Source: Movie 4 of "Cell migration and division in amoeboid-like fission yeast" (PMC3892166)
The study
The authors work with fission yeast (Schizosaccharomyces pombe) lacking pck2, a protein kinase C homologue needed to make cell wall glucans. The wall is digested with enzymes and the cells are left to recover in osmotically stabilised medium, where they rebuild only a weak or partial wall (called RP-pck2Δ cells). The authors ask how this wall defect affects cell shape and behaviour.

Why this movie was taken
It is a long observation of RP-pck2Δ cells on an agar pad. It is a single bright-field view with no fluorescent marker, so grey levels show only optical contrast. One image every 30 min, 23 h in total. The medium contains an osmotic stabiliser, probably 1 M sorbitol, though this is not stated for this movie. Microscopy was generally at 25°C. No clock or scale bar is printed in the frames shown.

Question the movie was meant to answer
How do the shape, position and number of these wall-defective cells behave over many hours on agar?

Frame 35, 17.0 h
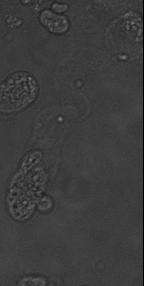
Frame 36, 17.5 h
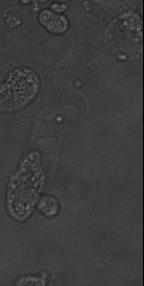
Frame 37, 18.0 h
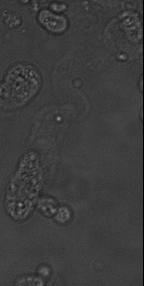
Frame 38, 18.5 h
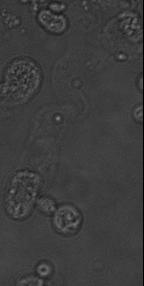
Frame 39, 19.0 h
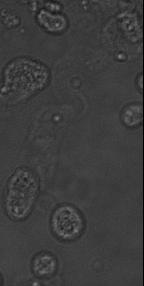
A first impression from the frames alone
Serial hand-off: the newest bud expands while the previous one becomes a conduit and empties. Seen: the flank bud grows to 17.5 h, then keeps its size while a second bud forms on its far end at 18.0 h and swells. The first bud is gone at 19.0 h and two separate bodies remain. Similar hand-offs occurred around 3.5-5.5 and 9.5-10.5 h, and the lower-border cell's small bud became the main body between 18.5 and 19.0 h while its source nearly disappeared. Inference: compartments at shared pressure drain into the one with the softest or largest-radius surface, so surface age could decide the direction of flow. When the middle compartment empties, the chain is cut into two bodies without a visible septum.

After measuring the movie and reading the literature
Wall-weakened yeast: one bud feeds the next
In one clear case, a weak-walled fission yeast cell grew a bud on a bud, most of the material reaching the second bud passed through the first, and by the time the first had emptied the cell had become two separate bodies.

The claim that most needs a test could not be tested: whether emptying the middle bud is what cuts the cell, and whether surface age steers the flow. Frames are 30 min apart and nothing marks membrane, wall, ring or pressure.

What is seen is a hand-off. From 17.0 to 19.0 h a weak-walled cell pushed out a bud, that bud pushed out a second, and the second swelled while the mother shrank. The second bud went from 178 to 675 px² in one hour. With rotational symmetry it gained 10.9 kilo-px³, yet the first bud held only 3.0 when this began. The mother lost 10.2 and the total barely moved. The first bud was therefore a passage. The total later jumps by about 45% in an hour, so these volumes are approximate.

The first bud left a faint outline. Its contrast rises after the bud empties at one position, but not nearer the mother's edge. A first ring test failed against 20 of 120 sites, all later found on the frame border; a correlation test did not discriminate. An empty wall is likely, not proven.

How general is it? In the one cell followed, the newest lobe grew in 3 of 3 bud-on-bud events. Two bodies with an emptied middle resulted clearly in 1 of 3, possibly in another at 3.5-6 h, and not at 10 h. The lower-border example is an ordinary bud. Of five other movies, one shows the same forward draining, and none shows the split.

Cause is inferred. The smallest compartment won, so size alone does not choose the first direction; a softer, newer surface would explain it. But newest and outermost coincide every time, and the mother later re-extends toward an older end. Neck pinching followed by drainage is about as likely as emptying being the cut; Movie 9 shows neck separation with the ring elsewhere. The second bud's rate is roughly that of ordinary protrusions in Fig. 1D.

The paper already reports new protrusions on old ones, partial wall as a reason, turgor dependence, rear retraction (Fig. 1E), retraction of an earlier protrusion (Fig. 6) and septum-free separation. Fig. 2A skips this episode. What is left is narrow: a volume account and one clear emptied middle bud. Germ cells of the nematode exchange volume similarly, but there larger cells win. Minute-scale imaging with membrane and wall markers would decide.

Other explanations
1. A neck pinched first, then bud 1 drained into the side still joined. For: neck scission without a ring is the paper's usual route, and Movie 9 shows it. Against: nothing decisive. 18.5-19.0 h: bud 2 gains 3.2, the mother loses 2.4 (within its ±2.6 error). The profile did not resolve the order. Likelihood 0.45.
2. Bud 1 lysed. For: gone within one interval. Against: bud 2 gains 3.2 against 1.8 held by bud 1, and an outline remains. The total cannot exclude it. 0.08.
3. Focus change or crawling rather than transfer. For: single plane, 45% apparent volume rise after 19.0 h. Against: continuous chain, reciprocal changes. 0.07.
4. Ring or septum at the neck. Unmarked here. In the paper 23 of 37 cells separated with no detectable ring at the neck. Not excluded. 0.1, overlapping rival 1.
5. Two-balloon instability, larger body wins. Against: the smallest grew first. Could help once bud 2 exceeded bud 1.

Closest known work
PMC3892166 (opened; nearest): same cells and the same movie; bud-on-bud, turgor drive, rear detachment and septum-free separation are all there. Left as new: the compartment volume account showing bud 1 was a conduit, and its emptying between two products, 1 clear case.
PMC8548275 (opened, passages): joined nematode germ cells exchange volume by hydraulic instability; there larger cells win, here the smallest, newest grew.
PMC5123018 (opened, passages): Listeria L-forms pearl with cytoplasmic transfer through membrane tubes; no emptied walled link.
PMC3098242 (abstract only): Ustilago hyphae leave empty sections by building retraction septa.
PMC4244569, PMC7434903 (abstracts only): FtsZ-independent L-form division.

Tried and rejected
Threshold plus watershed failed on plainly visible cells; replaced by edge tracing from hand-placed, jittered ellipses. Drift tracking on two dots was unreliable. A line profile did not resolve a septum or the order of neck closure. The first ring test for the residual outline failed (20 of 120 sites as high); the sites proved to be on the frame border. Frame-group correlation could not tell the outline from fixed background. Volumes after 19.0 h are not trusted. Not possible here: neck closure order, pressure, wall stain, nuclei, bleaching. Searches in checks found no match other than the source paper.

